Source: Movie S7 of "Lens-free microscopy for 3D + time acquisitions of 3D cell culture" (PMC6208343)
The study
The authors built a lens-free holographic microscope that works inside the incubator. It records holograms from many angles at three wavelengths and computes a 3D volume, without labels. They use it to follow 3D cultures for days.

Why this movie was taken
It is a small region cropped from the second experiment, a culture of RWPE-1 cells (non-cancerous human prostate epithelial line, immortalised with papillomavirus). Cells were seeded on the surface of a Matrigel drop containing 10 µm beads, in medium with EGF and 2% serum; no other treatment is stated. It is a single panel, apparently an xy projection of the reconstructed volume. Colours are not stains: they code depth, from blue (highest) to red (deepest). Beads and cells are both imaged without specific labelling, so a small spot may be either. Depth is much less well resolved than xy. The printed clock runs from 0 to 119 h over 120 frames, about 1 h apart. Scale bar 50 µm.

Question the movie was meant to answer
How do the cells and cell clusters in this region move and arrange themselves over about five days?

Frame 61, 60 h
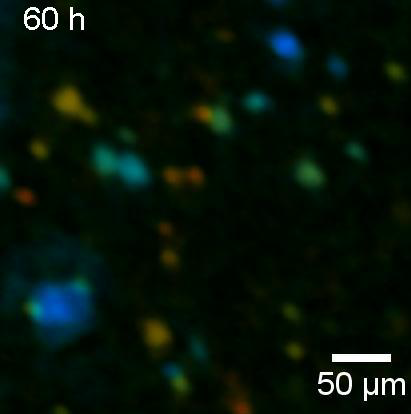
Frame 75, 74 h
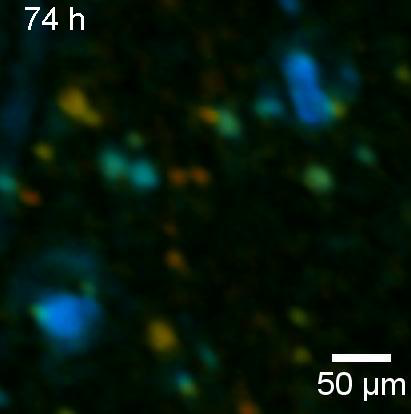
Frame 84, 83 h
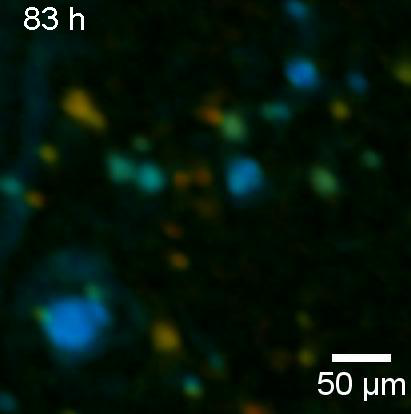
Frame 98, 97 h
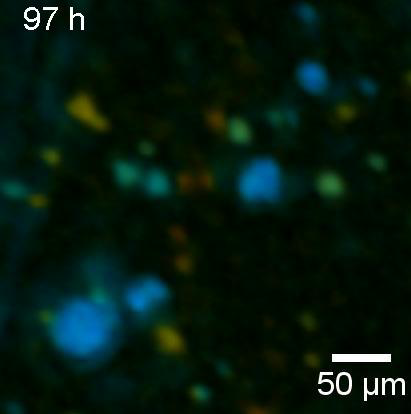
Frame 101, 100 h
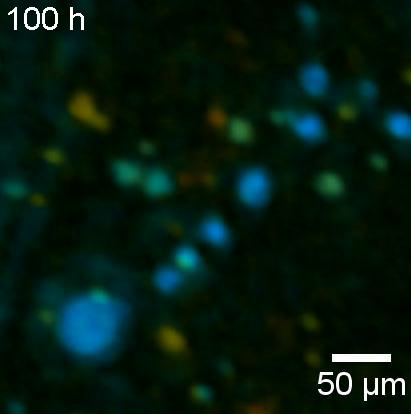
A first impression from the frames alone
The reused route begins curved, off the straight line between the clusters, and becomes almost straight once the strand forms. Seen: by eye, the traveller at 57 h and the returning units at 68-71 h lie roughly 30-40 µm to the same side (toward the lower right) of the straight line joining the two clusters. The file at 100 h lies about 25 µm off that line, and the strand at 119 h lies almost on it. Inference: a straight tension line or mutual attraction would predict travel along the chord. Reuse of the same detour fits a physical trail or groove better, with deposited or remodelled matrix as candidates. Established: other epithelial cells can leave matrix footprints that guide later movement (PMC8257581, cited in the notes). The later straightening could mean that the chain takes up slack, or that the end bodies shift onto its axis. The notes report reuse but call the first path nearly direct.

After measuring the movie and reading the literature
Cells reuse a detour; the ends shift later
In one filmed region, prostate cells moving between two clusters took the same slightly bowed route in all four full crossings, even after 23 hours with nobody on its lower half, and the final strand looks straight mainly because the bodies at its ends shifted sideways onto that route.

What is missing comes first: the movie shows no matrix, gel relief or force, so neither a trail nor tension was tested. There is one route, with four full crossings in three bouts, perhaps by some of the same cells. The one other region tested, S8, does not show the one-sided rule.

Between 53 and 119 h, RWPE-1 cells travel between a lower cluster and an upper body about 300 µm away, and a strand then forms. Measured against the line joining the two bodies in the same frame, 70 of 70 sampled positions lie on the lower-right side. The first traveller bows 18-38 µm, the returning units and the 94-97 h crossing reach 34-40 µm, the file at 100 h lies 23-28 µm off, and the strand at 119 h only 1-6 µm off over its middle and upper part. The detour is shallow, 5% longer than the chord.

The four crossings overlap in drift-corrected coordinates. Their spread at mid-route is about 1-2 µm when the end bodies or an outside shallow landmark set the drift, and 2.5-3.4 µm with a slightly deeper pair; elsewhere it is 3-7 µm. A deeper reference separates one crossing by 19 µm, so exact overlap is not proven. The lower half of the route is empty for 23 h, then crossed at the same offset. Two of the four crossings begin nearer the chord and swing outward, which attraction along the chord does not predict. Following a leader does not easily explain the crossing after the gap, though a parked unit ahead could have attracted it.

The straightening is mainly the ends moving. Mid-route stays about 30 µm from the original chord, with a dip to 19 at 112 h, while the upper body shifts about 41 µm and the lower 14 µm to the route's side. Part of the upper shift is merger with cells arriving from the right, and drift after 98 h is extrapolated. The lower bend itself also loses about 10 µm. In S8 a bowed flank is reused in part, but units lie on both sides of the chord and the strand itself draws inward.

A cell-made trail is possible, but a groove or stiff line already present fits equally well. The paper reports the 'exact same path' and the branch, and calls the path linear and direct; its Fig. 5c draws the offset without remark. The nearest known result is footprint guidance on printed surfaces. This is a modest new case from one region.

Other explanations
1. Straight attraction or tension along the chord: predicts scatter about 0. Against: 70 of 70 on one side and 2 of 4 crossings move outward. Pull toward another point is not excluded. 10%.

2. A groove, fibre, stiffness or height feature already there before the first traveller: predicts the same reuse. No measurement separates it from a trail. 30%.

3. Follow-the-leader: fits 2b (about 2 h behind 2a) and the files after 98 h. Against: the 94-97 h crossing follows 23 empty hours on the lower half and bows 8, 22 and 13 µm off the line to the parked unit. That unit could still attract it. 10% as the whole cause.

4. Side of departure and arrival only: partly true, since the first traveller is 21 µm off at its first free position. But the offset grows to 38 and two crossings start near the chord. 10% as the whole cause.

5. Drift or depth shear: gel drift is about 40 px right and 25 px down by 93 h, but the same-frame chord removes it if bodies and units share a depth. Under 5% for the offset; it does limit the claimed precision.

6. The strand is pulled onto the chord: supported by about 10 µm of lower-bend straightening, the dip at 112 h, and S8 (about 94-100 to 50-71 µm). It does not explain the main mid-route change in S7. 15% as the main cause there.

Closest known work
Nearest: PMC8257581 (opened, passages). MDCK, Caco2 and some RPE1 cells on patterned surfaces leave long-lived footprints, with deposited fibronectin and laminin, that guide later movement. Same: epithelial cells return to visited ground. Differs: flat printed substrates, no two-cluster route, no strand. What is left as new: a measured off-chord route in Matrigel reused by RWPE-1 units after an empty interval, and end bodies shifting onto the strand, in one region.

PMC8115695 (opened, passages): back-and-forth movement in mammary organoid branches remodels collagen into a cage that guides elongation. Differs: collagen I, inside branches.

PMC9424768 (opened, passages): airway smooth muscle cells on Matrigel with collagen move toward each other and form branches by traction sensing. Differs: cell type, added collagen, attraction.

PMC6208343 (source, opened): same route reused and becoming a branch, described as linear and direct.

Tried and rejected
Drift as the cause of the offset (same-frame chord gives the same result). Deeper landmarks as sole drift reference (depth shear; kept as a test, and it loosens the agreement of the crossings). An outside shallow landmark, tealR, to 98 h (supports the fixed route). Line to the parked unit for the 94-97 h crossing (bows 8-22 µm off it). Scale error (S6 agrees). Landmark traces that jumped when shallow cells passed (teal_up, orangeC, or2, late tealR) were not used. S8 as a full repeat: rejected after all units were measured. Seven literature searches; checks gave nothing closer.

